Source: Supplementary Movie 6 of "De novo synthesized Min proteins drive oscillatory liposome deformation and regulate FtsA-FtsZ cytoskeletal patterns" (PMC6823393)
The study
The authors enclose the E. coli minD and minE genes, a purified transcription-translation mix (PURE system), chaperones and extra ATP in lipid vesicles (liposomes), so that MinD and MinE are made inside them. They test whether the proteins work there as a self-organizing system. There are no living cells.

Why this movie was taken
It is part of the liposome experiments and follows individual vesicles over time. Membranes are DOPC/DOPG (PC/PG). The grey signal is eGFP-MinC, purified and enclosed at 1 µM; MinC binds MinD, so it reports where MinD is, at the membrane or in the lumen (vesicle interior). The membrane dye is not shown. Confocal imaging at or near the liposome equator, 37 °C, during or after expression. Three clips play one after the other, each of a different example; parts of neighbouring liposomes may be in view. Frame interval not stated and no clock is printed. Scale bar 10 µm, where shown.

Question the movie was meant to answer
How is eGFP-MinC distributed in each liposome, and how, if at all, does that distribution behave over time?

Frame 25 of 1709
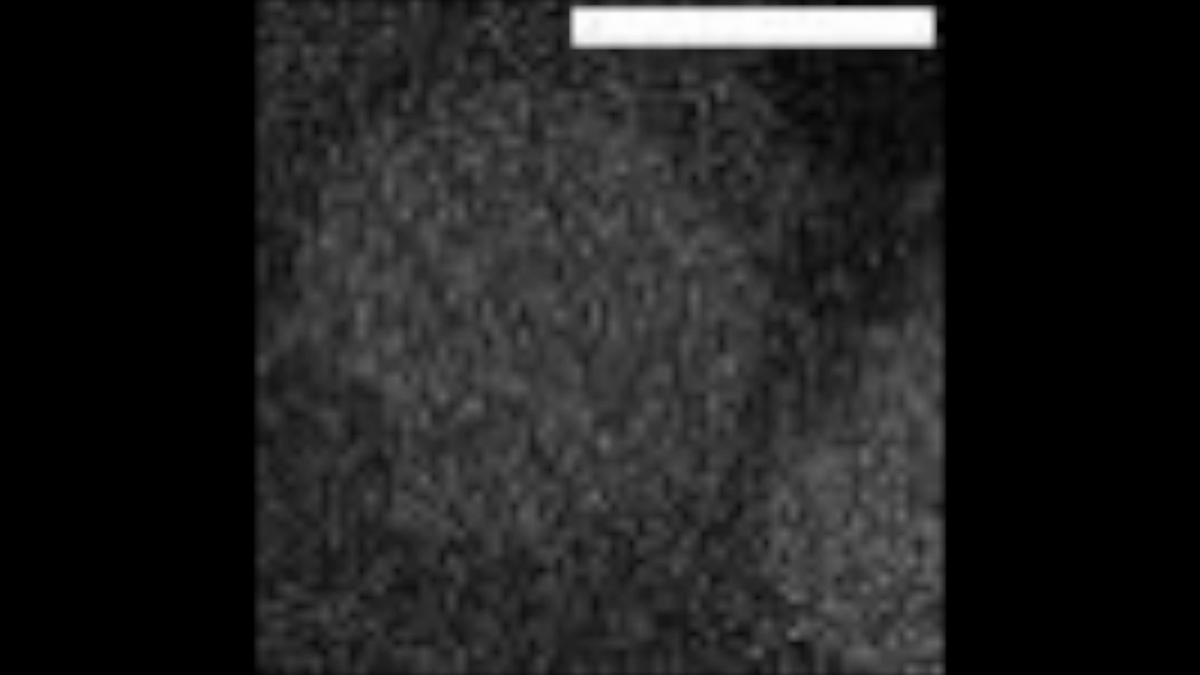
The liposome is a cell-sized compartment that has to make its own Min proteins: the PURE system transcribes and translates minD and minE inside a DOPC/DOPG membrane, and the extra ATP fuels what they do. In other work, ATP-bound MinD dimerizes and inserts its amphipathic helix into anionic membrane, recruiting more MinD. MinE then binds it, triggers ATP hydrolysis and sends MinD back to the lumen, where it must exchange nucleotide before rebinding. In E. coli this cycle produces pole-to-pole oscillation, which keeps MinC, the division inhibitor, away from midcell. Here eGFP-MinC has no membrane cycle of its own and reports on MinD. The opening title calls this example "from pulsing to circling"; that is the authors' label, still to be seen.

At this moment the reporter is mostly in the lumen. A vesicle roughly 13 µm across is filled with weak, fairly even eGFP-MinC signal, brighter than the medium but with no brighter rim, and part of a slightly brighter neighbour looks the same. So little MinD appears to be holding MinC at the membrane. Too little MinD may have been made so far, or MinE may have just released it, a detached phase of a cycle. One noisy frame cannot separate these.

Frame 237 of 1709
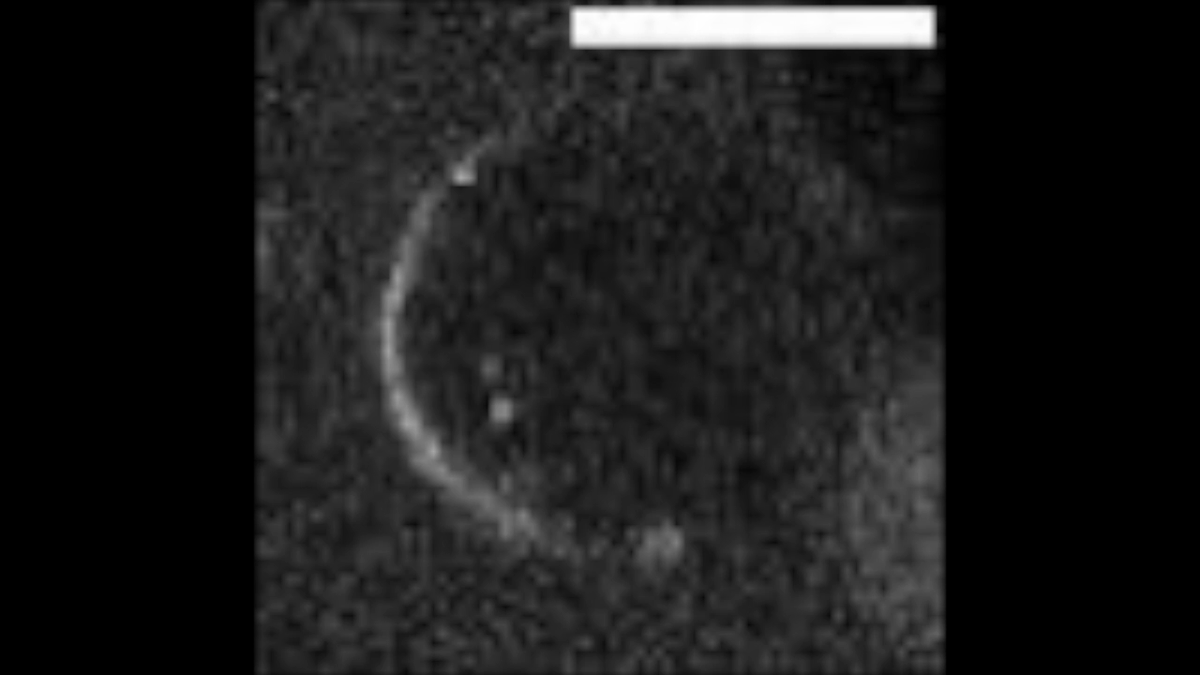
The synthesized MinD and MinE first pulse and then break that symmetry. Three times MinD loads around nearly the whole rim, carrying eGFP-MinC with it and draining the lumen to about the same low level. After the first two pulses the rim fades and the lumen refills to its starting brightness, so the opening frame was a detached phase, not a shortage of MinD. The third release is incomplete: while the lumen has only partly refilled, MinD gathers intensely on a ring-shaped compartment about 4 µm across, on the upper flank facing away from where the rim was brightest. An arc spreads from it over the top and down the flank beside the neighbour. Both then clear, and MinD strengthens on the opposite flank while the lumen stays dark. From here released MinD probably rebinds elsewhere instead of filling the lumen; whether the zone will travel or switch sides is not yet clear.

The membrane bends with the cycle. At each loading the vesicle turns angular or pear-shaped, and it becomes round again as the rim dims but is still visible, so this is a real shape change and not a shift in focus. MinD binding probably bends slack membrane reversibly.

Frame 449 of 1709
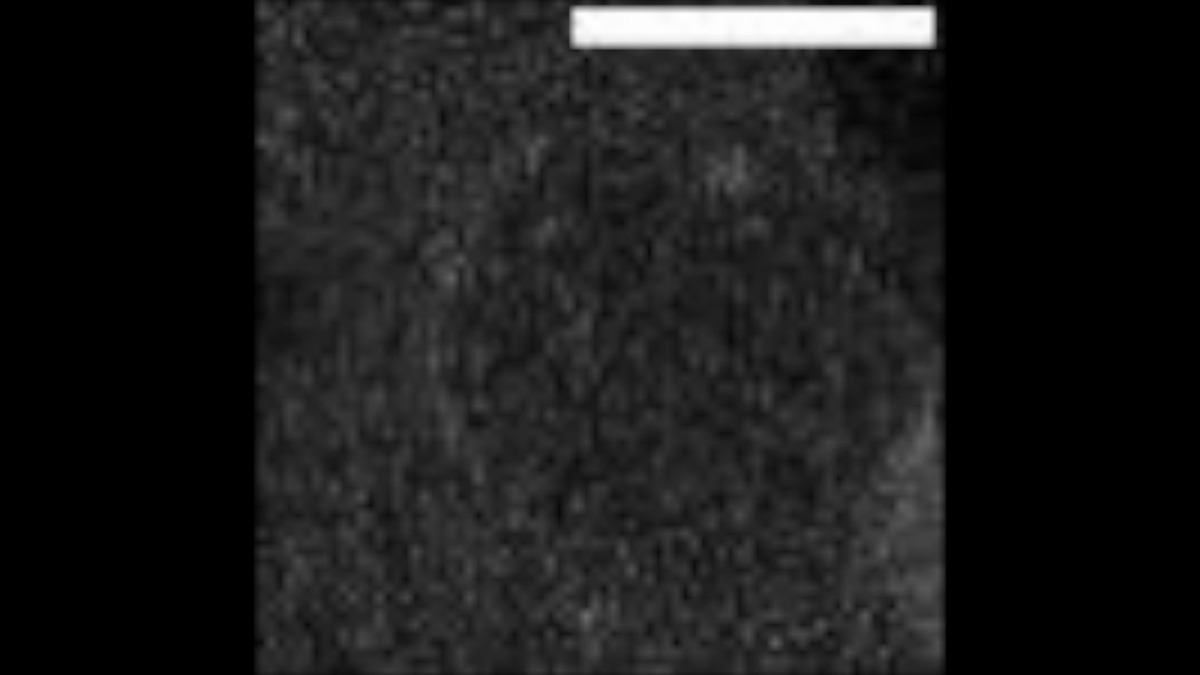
The Min proteins now circle the membrane in one direction. The MinD-rich arc, marked by eGFP-MinC, moves from the far flank over the top to the upper flank that carries the bud-like compartment, down the flank beside the neighbour, through the base and back to the far flank, then makes most of a second circuit the same way. It covers roughly a third to half the rim and passes smoothly through every intermediate position, so this is a travelling wave and not pole-to-pole switching. The first circuit takes about 90 to 100 movie frames. The lumen stays far below its filled level throughout. MinE probably accumulates behind the arc and strips MinD, which recharges with ATP and binds ahead.

The ring-like compartment lights up intensely on both passes, at nearly the same place, and loses its signal as the zone moves on. It is probably a lasting bud or attached vesicle that takes part in the wave, although MinD may also change its shape; without a membrane dye it is invisible when empty of reporter.

On the second arrival at the far flank the arc fades until the rim is almost bare, yet the lumen does not brighten. MinD is probably bound above or below the focal plane.

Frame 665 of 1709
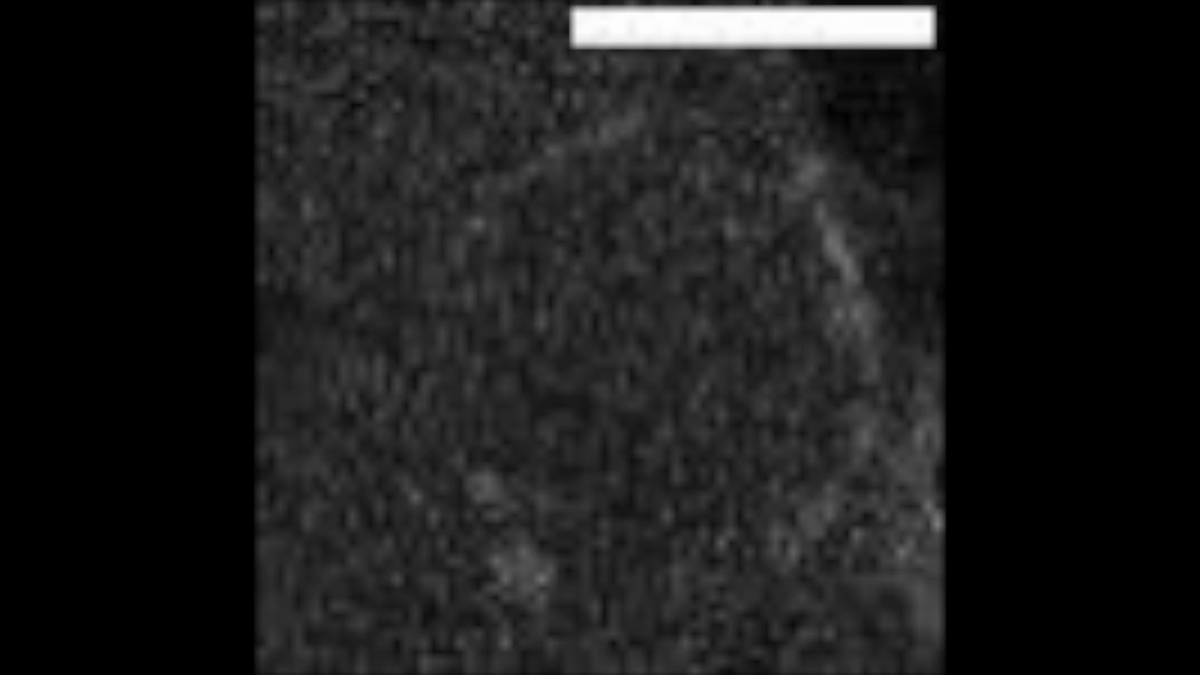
The Min proteins keep circling in the same direction, so the bare rim was a stage of the wave, not an end. The MinD-rich zone reappears at the top, brightens on the bud-bearing upper flank, and passes down the neighbour's side, through the base, up the far flank and over the top. It then makes most of another circuit. Each takes roughly 90 to 115 movie frames, with no sign of switching straight across. The signal is strongest near the bud and base and weakest from the far flank to the top, as it was one circuit earlier. That repeat suggests the path is tilted and partly leaves the focal plane there.

Ring-like buds or small vesicles also appear at the base and the far flank, within or just behind the MinD-rich arc of that moment. The outline becomes angular where the arc lies, most clearly on the far flank. This fits MinD loading bending slack membrane, probably by helix insertion and crowding, though small bodies could also drift into focus.

MinD is now sparse again, with a fading arc near the top and a weak one starting beside the neighbour. The lumen has not brightened, so this is again the dim leg of the circuit and not a release.

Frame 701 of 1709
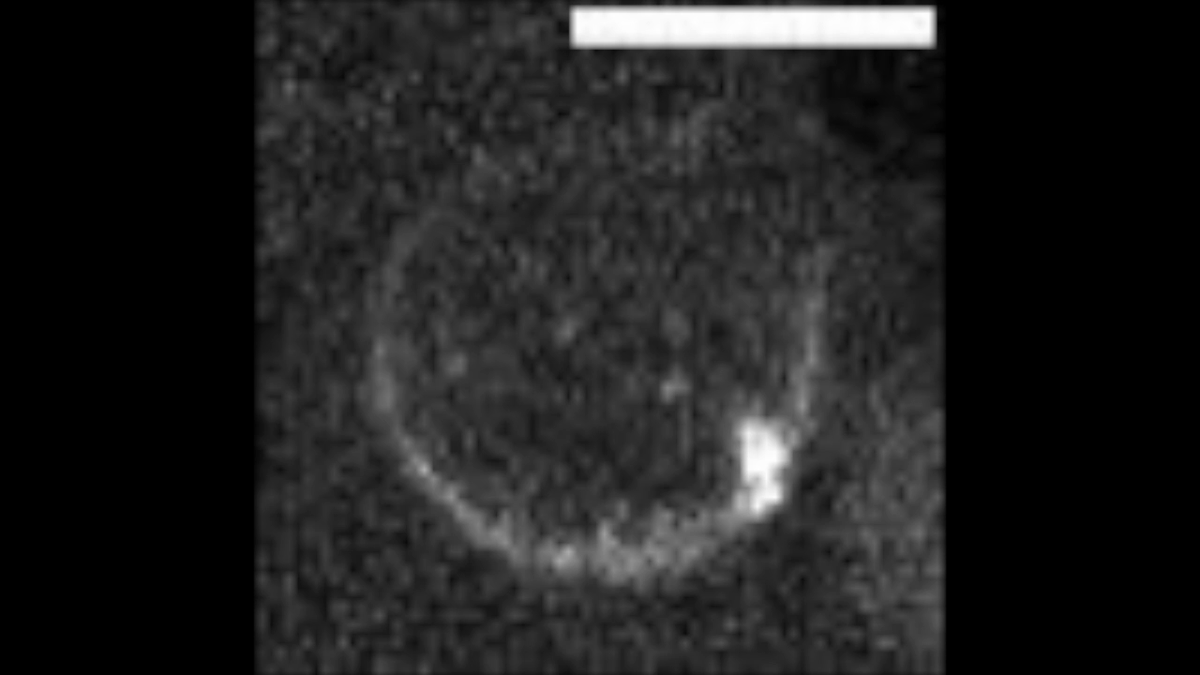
MinD is starting another circuit in the same direction: the sparse phase ended as eGFP-MinC loaded the flank beside the neighbouring liposome, advanced across the base, and has now reached the opposite flank. MinD probably recruits more MinD at this front. The rear clears more slowly, so the first flank still carries a thin arc and the MinD zone now spans over half the rim. MinE has probably not yet built up enough there to strip it.

The membrane may also be remodelling. Bright bodies, one apparently separate in this plane, appear on the lumen side of the first flank, and one cluster persists while that flank moves inward by about a micrometre. Inner-leaflet helix insertion by MinD should favour curvature toward the lumen, so slack membrane may be folding inward, stacking MinD-coated surface into a brighter signal. The opposite flank is too faint at first to rule out that the whole vesicle drifted, and any out-of-plane connection remains unseen.

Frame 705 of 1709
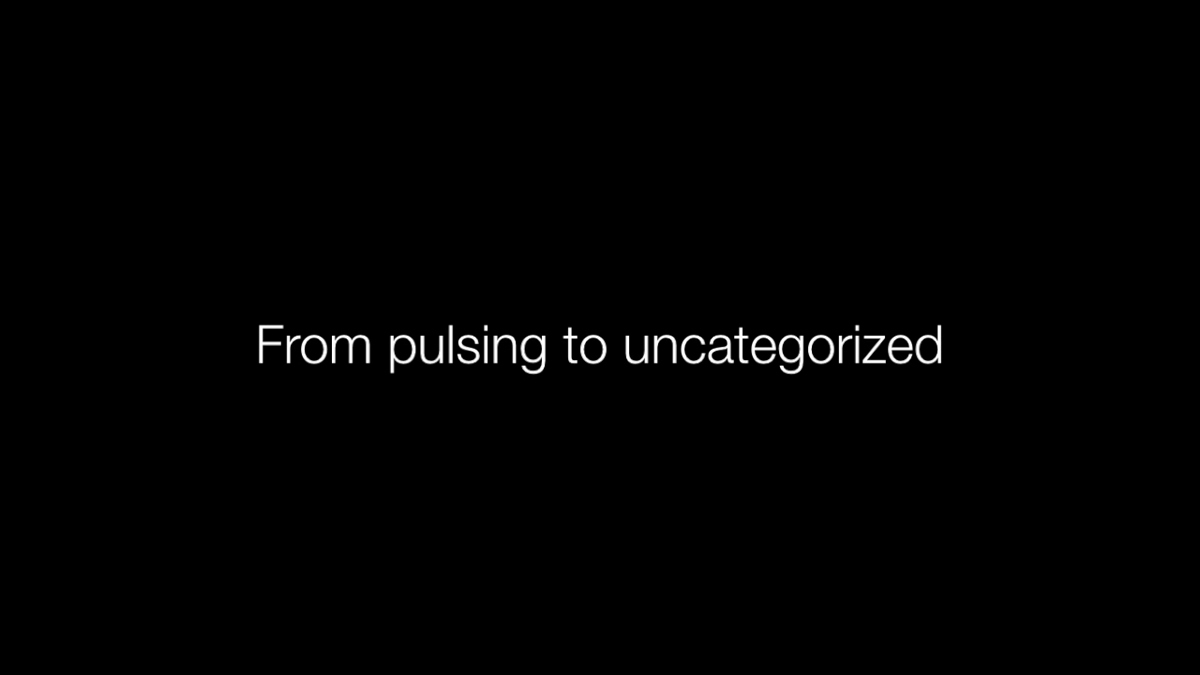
The first liposome's record ends with MinD, reported by eGFP-MinC, still unevenly spread on the membrane, so its wave was running when the clip was cut. No vesicle is visible now. A title announces a different one, which the authors describe as passing "from pulsing to uncategorized"; that is their label, not yet something seen here.

Pulsing in this system means MinD loads around the whole membrane together and then returns to the lumen together, probably because binding and MinE-driven release stay nearly in step everywhere. The first liposome began that way and gave it up for circling after a release that never fully refilled the lumen. "Uncategorized" suggests dynamics that later fit no single named mode. A shift could come from continuing synthesis changing the MinD and MinE levels or ratio, from ATP depletion, or from a change in membrane shape.

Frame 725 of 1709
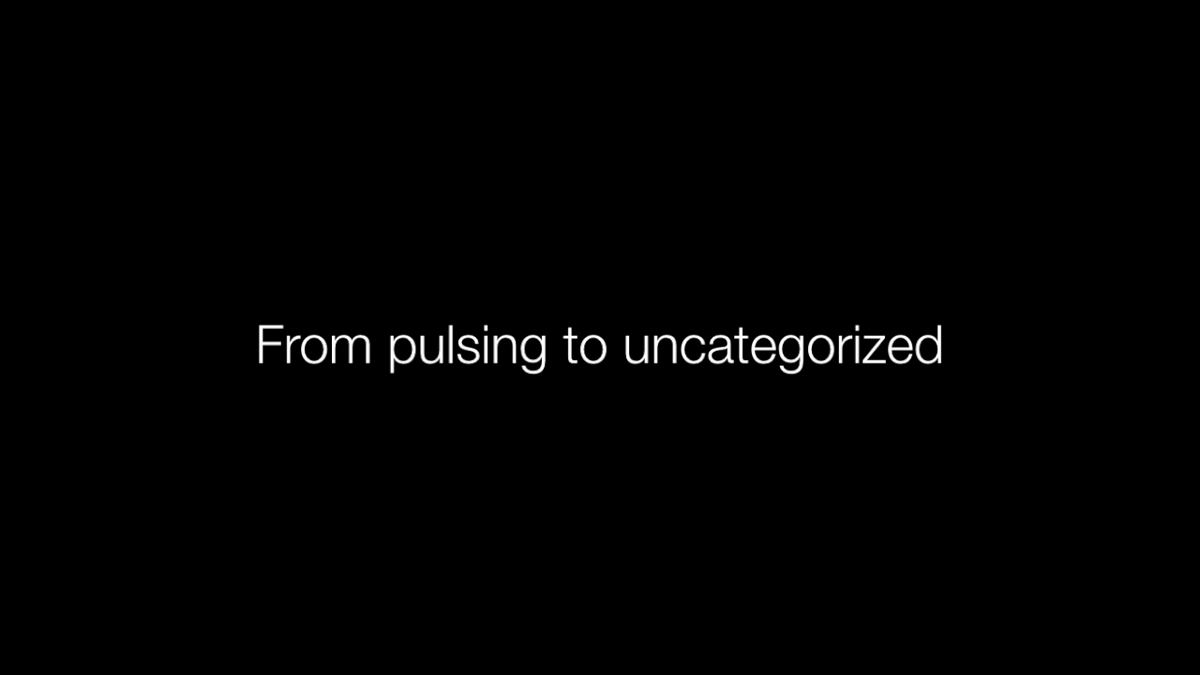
No liposome is in view, so this interval says nothing new about where MinD and eGFP-MinC are: the title card for the second vesicle is simply still showing. Nor does the gap measure time in the reaction, so it cannot be read as a pause in Min cycling or as a continuation of the first vesicle.

When the new liposome appears, true pulsing should show as eGFP-MinC leaving the lumen while the whole rim brightens, then refilling the lumen as the rim dims. If the pattern then changes, the key question is whether MinD still exchanges between membrane and lumen but loses its synchrony around the rim, or whether exchange itself slows. The first would point to a changed balance of MinD recruitment and MinE-driven release, the second possibly to failing ATP supply.

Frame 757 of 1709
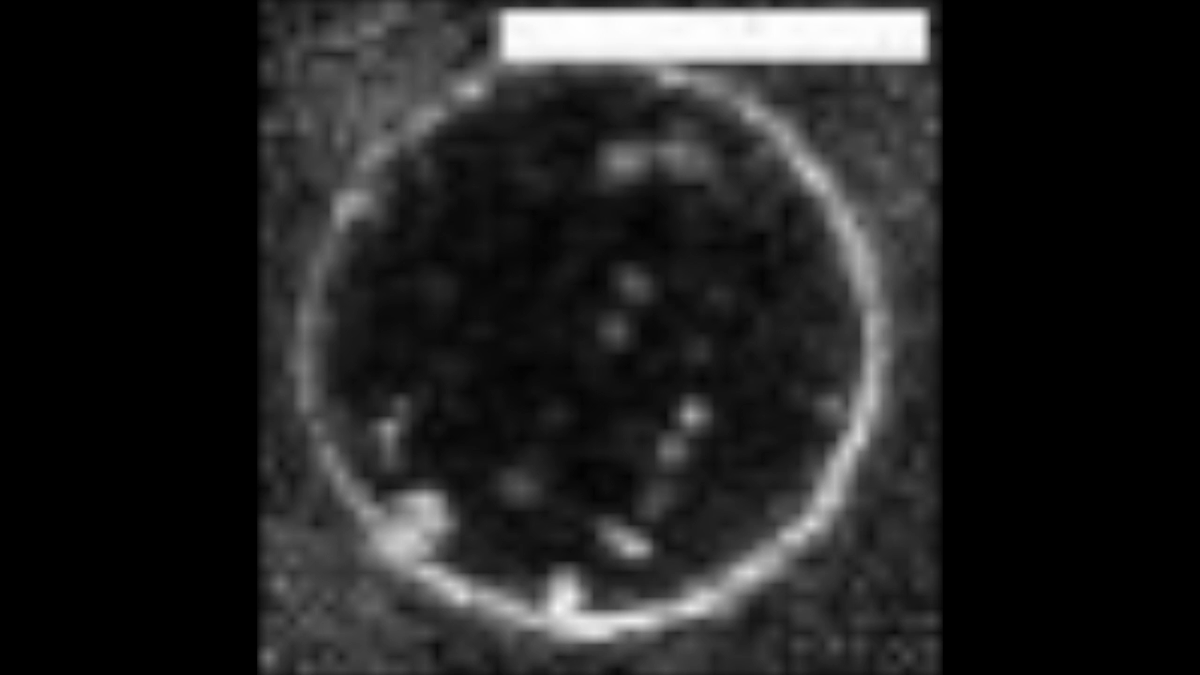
MinD in this second vesicle, about 13 µm across, has switched from almost no membrane binding to loading the whole rim, taking eGFP-MinC with it. The reporter filled the lumen evenly with no rim through several samples; then, between two of them, the rim lit up all around and the lumen went darker than the surroundings. Because the outside stayed grey, this is real depletion of the lumen, not a change in display.

Such abruptness suggests cooperative binding: membrane-bound MinD recruits more MinD until the lumenal pool is nearly spent. No travelling front was resolved, which fits the loading half of a pulse, although the base and one flank are richer. Release is still needed to show a cycle; synthesized MinD could instead just have crossed a binding threshold.

Bright clumps at the base and spots in the lumen probably mark MinD on inward folds or internal vesicles, though protein aggregates are possible.

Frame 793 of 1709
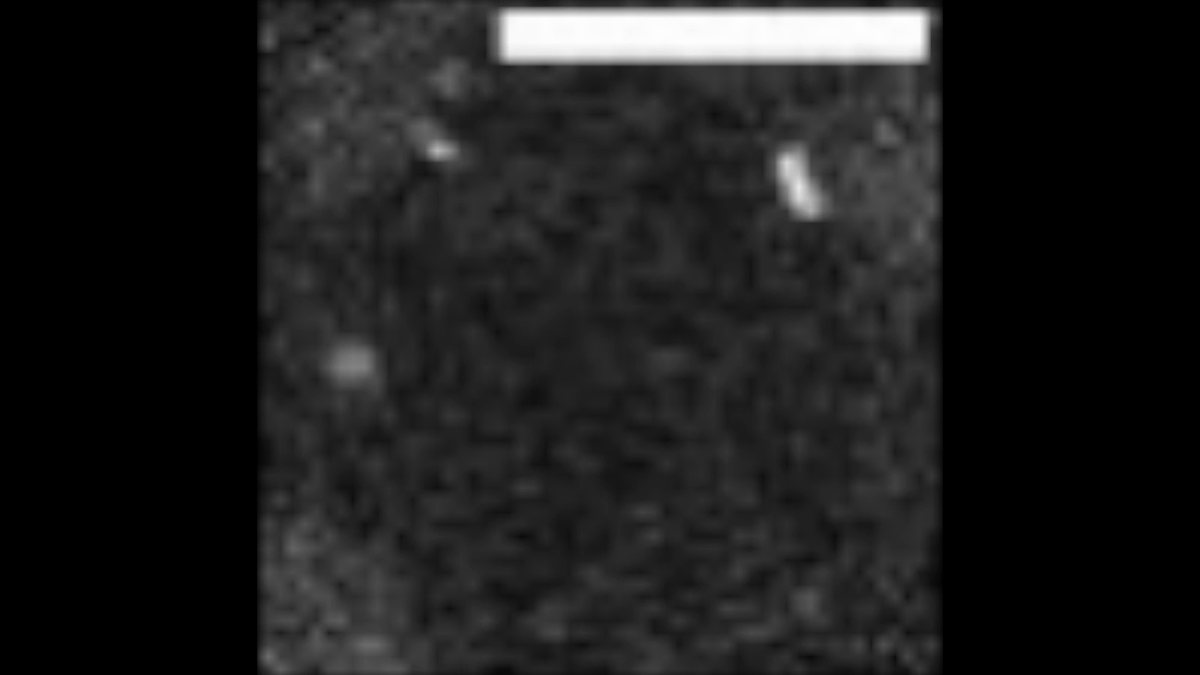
The synthesized MinD has now been released from the membrane, completing one full pulse and ruling out my alternative of a one-way binding threshold. eGFP-MinC faded from the whole rim while the lumen brightened evenly, so this is transfer back to the lumen; bleaching would not brighten the interior.

The return was incomplete. The lumen regained only about two thirds of what it had lost, then began to darken again while the rim in this plane was still bare and the surroundings unchanged. Some MinD has therefore probably started to rebind above or below the focal plane.

Release was slower than loading. The rim dimmed over about seven images, whereas it had filled within one. Recruitment of MinD by bound MinD probably makes loading abrupt, while MinE must build up on the MinD layer before stripping outpaces rebinding. Release was nearly but not perfectly synchronous: one upper flank dimmed early and the opposite upper flank kept the last faint arc.

The bright bodies change position between samples, so they are mobile or drift through the focal plane. A few, one rod-shaped, stay bright beside the bare rim. That weakens the idea that all are ordinary membrane folds; some may be aggregates, or separate membranes releasing MinD out of step.

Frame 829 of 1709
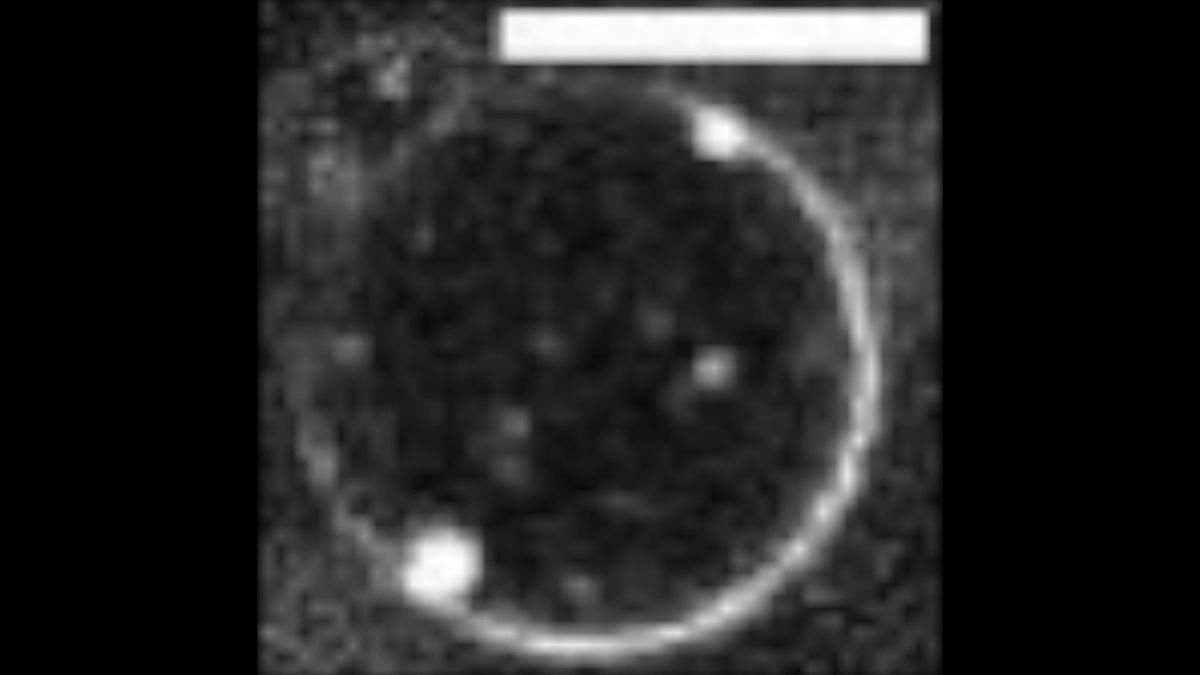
The vesicle has begun a second pulse, so the Min proteins are cycling repeatedly. The lumen went on losing eGFP-MinC while the rim in this plane was still bare, so MinD probably rebound first above or below it. The rim then brightened and the lumen darkened to its earlier low. This loading has a visible order: the upper half lit first with the base almost bare, the whole rim followed, then signal strengthened along one flank and the base. The upper flank beside the small neighbour is now nearly bare, so MinE has probably overtaken MinD there first. That makes this a pulse with a phase gradient, which could drift toward a wave.

Most lumenal and rim-attached bodies faded during the bare phase and reappeared with loading. This favours internal vesicles or folds that bind MinD, over permanent aggregates. One near the base has grown very bright beside a weakening rim, possibly cycling late or moving into focus. The small neighbour also shows a faint ring, perhaps its own MinD loading.

